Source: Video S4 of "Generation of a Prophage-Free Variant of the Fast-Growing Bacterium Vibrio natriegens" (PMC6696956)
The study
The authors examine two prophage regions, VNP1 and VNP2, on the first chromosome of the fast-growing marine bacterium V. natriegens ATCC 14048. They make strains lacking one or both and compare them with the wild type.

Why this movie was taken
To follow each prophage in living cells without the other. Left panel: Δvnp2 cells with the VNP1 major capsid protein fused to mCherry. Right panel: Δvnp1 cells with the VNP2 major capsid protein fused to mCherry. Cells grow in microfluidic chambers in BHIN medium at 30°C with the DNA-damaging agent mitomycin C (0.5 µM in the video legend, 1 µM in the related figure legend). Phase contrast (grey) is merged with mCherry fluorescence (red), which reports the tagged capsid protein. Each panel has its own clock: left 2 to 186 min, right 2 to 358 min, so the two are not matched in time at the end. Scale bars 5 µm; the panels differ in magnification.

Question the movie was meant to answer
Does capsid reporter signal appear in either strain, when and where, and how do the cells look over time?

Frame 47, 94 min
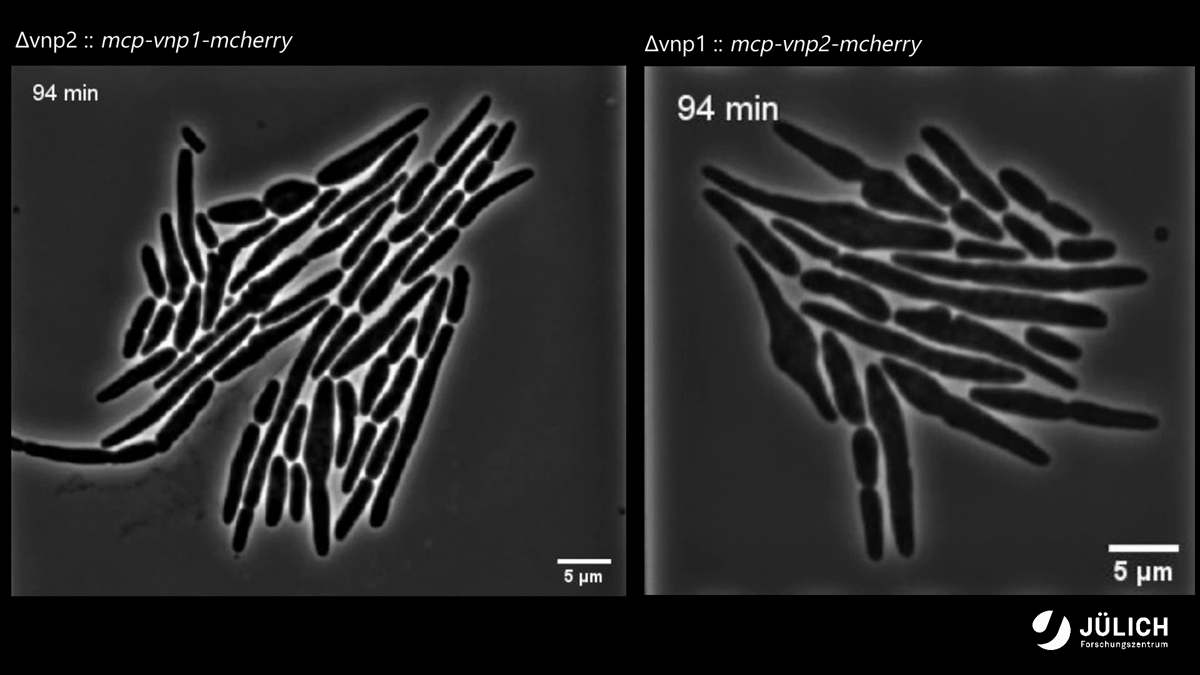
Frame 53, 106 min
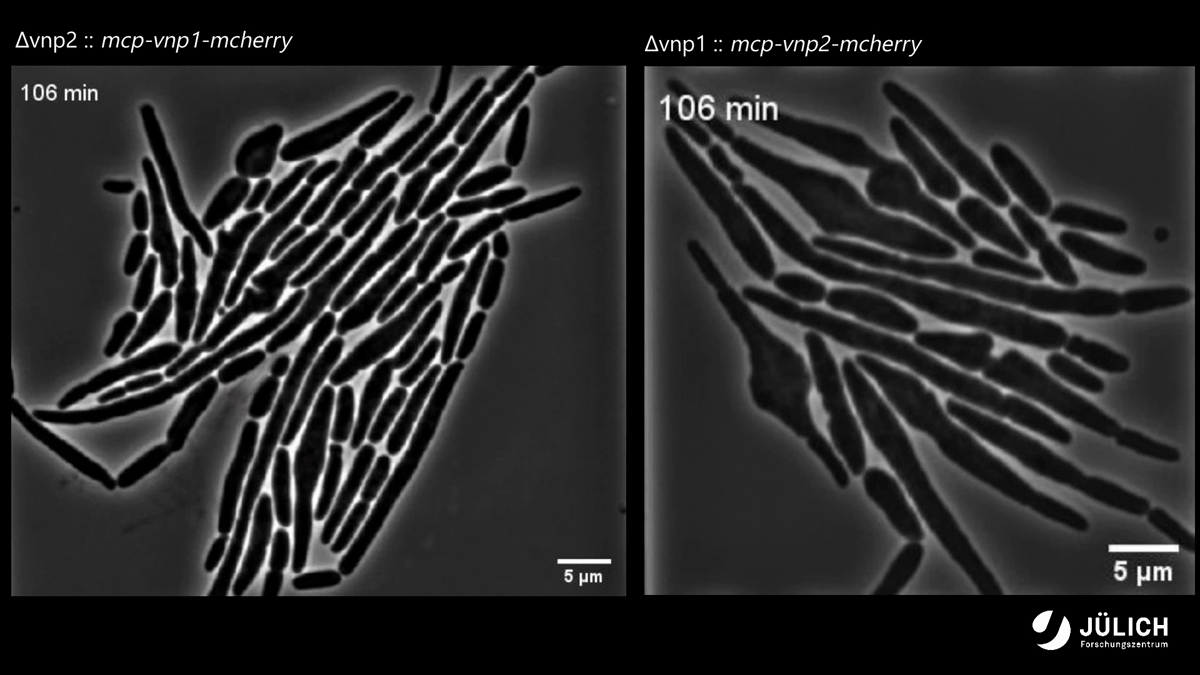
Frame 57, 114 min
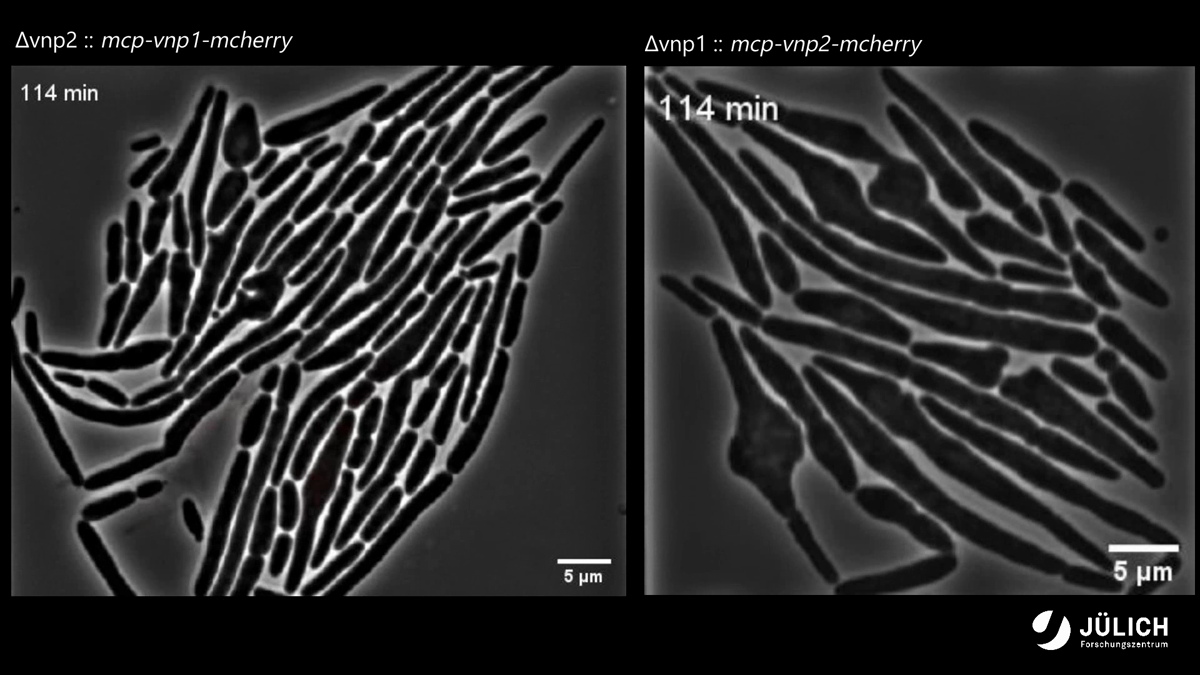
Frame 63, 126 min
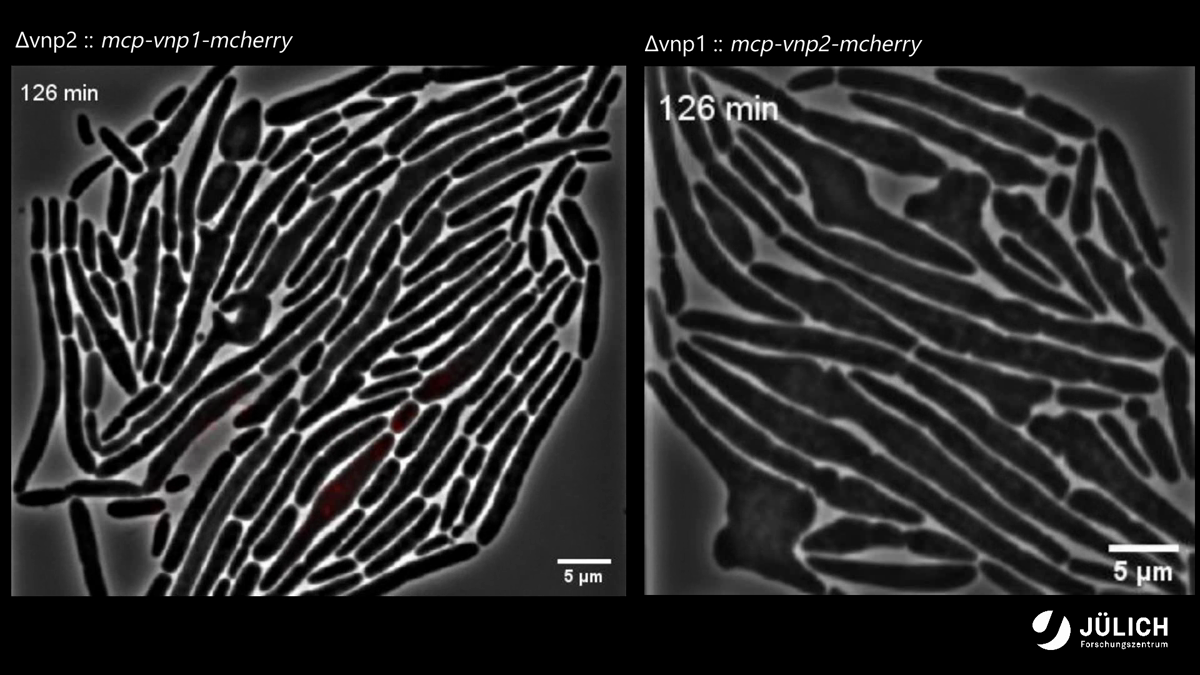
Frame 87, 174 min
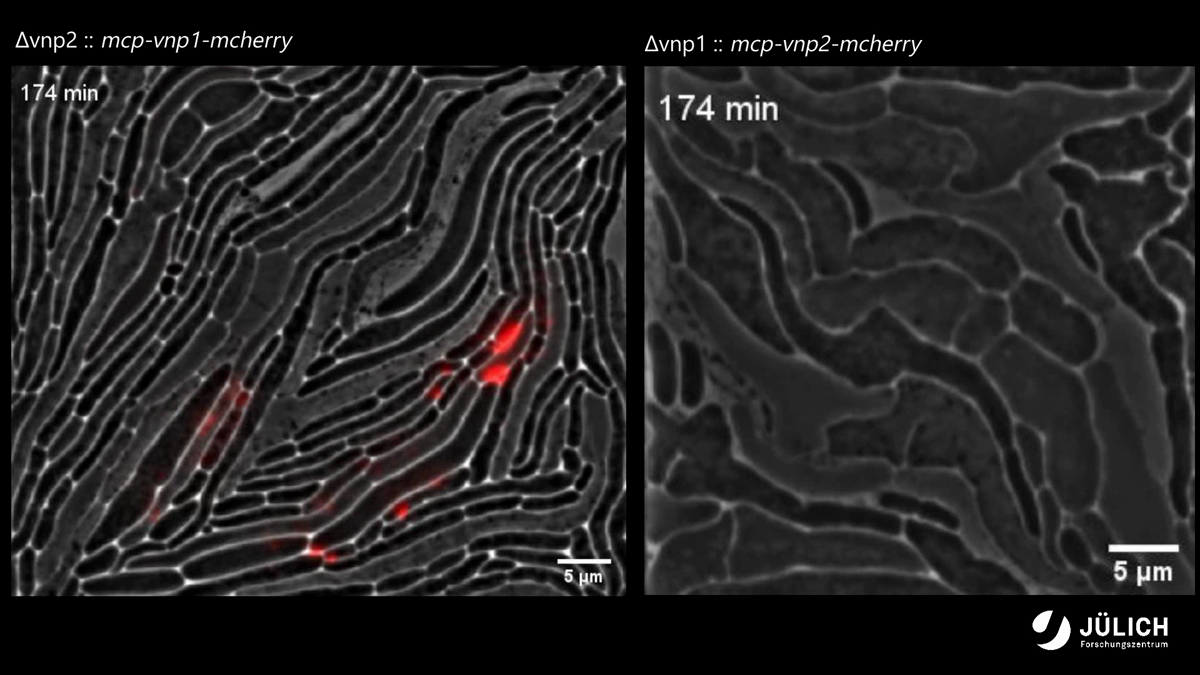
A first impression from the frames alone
A cell dies before its capsid reporter becomes visible. Seen: this filament bursts without visible capsid signal, then mCherry appears from about 98 min in its debris and grows with no intact host there. Inference: VNP1 late expression and lysis can outrun fluorophore maturation, so counting live labelled cells would undercount induced cells. A later VNP2 case, a slender filament only dimly labelled before it disappears at 326 to 330 min, points the same way.

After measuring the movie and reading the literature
One burst cell's remains turn red later
In one of six label-yielding bursts followed here, a bacterium broke open with no visible red phage-coat label and its remains then turned red, most likely because the red tag is slow to become fluorescent.

What the movie cannot settle comes first. The red was clipped for display, so "unlabelled" means below the display floor. There is no reporter for VNP1-driven lysis, and prophage-free cells in mitomycin C also leave emptied areas and ghosts, by about 220-246 min on their own clock. The wider claim, that live labelled cells undercount induced cells, rests on one filament.

That filament is real. It is whole at 90 min and gone at 94. The left panel has no red at all through 94 min; at 98 min a faint patch lies in the gap, while the rest stays at zero until 102 min. At least 90% of the red sits on debris or gap until 114 min. By 126 min 43% lies on dark cells, so later growth cannot be credited to debris alone.

Among bursts yielding red that I could follow, this is 1 of 3 for VNP1 and 0 of 3 for VNP2. The two VNP1 sites that burst at 126-130 min were labelled while intact, and so were the VNP2 cells, including the slender one cited in support, labelled some 20-28 min before it burst. A swollen cell that burst unlabelled at about 138-142 min left remains that stayed almost dark to 186 min. Death alone does not make red.

Slow mCherry maturation is the best explanation. VNP2 debris supports it: it stays in place after 246 min, yet 86% of the final displayed signal comes later, with apparent half-times of 38-76 min depending on treatment. In E. coli with translation blocked, mCherry matures sigmoidally, 69 min on average, though 15 min is also published. The left site reaches 63% of its last value about 66 min after the burst. Against this, two different models fit the left curve equally well, many VNP2 foci saturate, and hidden label or an unlabelled neighbour remain possible.

The source paper's Fig. 4C pictures red among debris, but its legend says particles in cells, then lysis; Fig. S7 shows particles without timing. The passages read mention no delay. Its qPCR frequencies are unaffected. The nearest opened paper, PMC3796512, already shows mCherry brightening without new synthesis, in living cells. What remains is one filmed exception to the stated order, and a sound caution about timing lysis with a slow tag.

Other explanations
1. The live filament already had label below the display floor and its debris later crossed it. About 18%. For: display black is clipped. Against: release and spreading lower displayed signal. It mixes with maturation and cannot be separated without raw data.
2. Material from another producer caught on the debris. About 10%. For: later red lies on neighbours, and labelled cells burst at 126-130 min. Against: this site is red from 98 min, before any other visible label. An unlabelled producer cannot be excluded.
3. Synthesis or assembly continuing in the lysate. About 5%. No direct test; contents are diluted in flow.
4. Autofluorescence, optical bleed or an effect of death itself. About 2%. Against: the swollen cell's remains stay dark, as do other remnants.
5. Squeezing of debris by neighbours: may steepen the later left rise; does not explain onset in an open gap or the fixed VNP2 debris.

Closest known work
Nearest: PMC3796512 (opened). E. coli mCherry fluorescence rises sigmoidally after translation is stopped, average 69 min (45-114). Same: fluorescence rising without new synthesis on this time scale. Differs: living cells, no lysis, no capsid fusion. What is left as new is one filmed example of a phage-capsid tag appearing only in debris.
PMC4353708 (opened): colicin expression and release; checked reporter maturation (under 12 min) to exclude a delay. Same caution, fast tags, no debris signal in passages read.
PMC3423380 (opened): mCherry reporter for a gene transfer agent; notes oxygen need. No filmed burst followed by label in passages read.
PMC7372221 (opened): two-colour colicin and lysis reporter; no delayed label in passages read.
PMC7580223 (not opened): live prophage induction reporters.
Searches in checks found no direct report; ten searches of titles and abstracts cannot show absence.

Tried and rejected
Automated census of bursts: swamped by registration artefacts, replaced by a count of clear events. Curve shape as proof of maturation: models not separable. Fixed windows on VNP2 foci: 23 of 26 saturate and small late movements spoil them, folds 0.4 to 9.4. Tenfold rise of the second VNP1 group after its burst: not used, neighbours mix in. Upper cell burst at 126-130 min as a second unlabelled case: rejected, it was dimly labelled while intact. Slender VNP2 cell as a second case: rejected, labelled first.

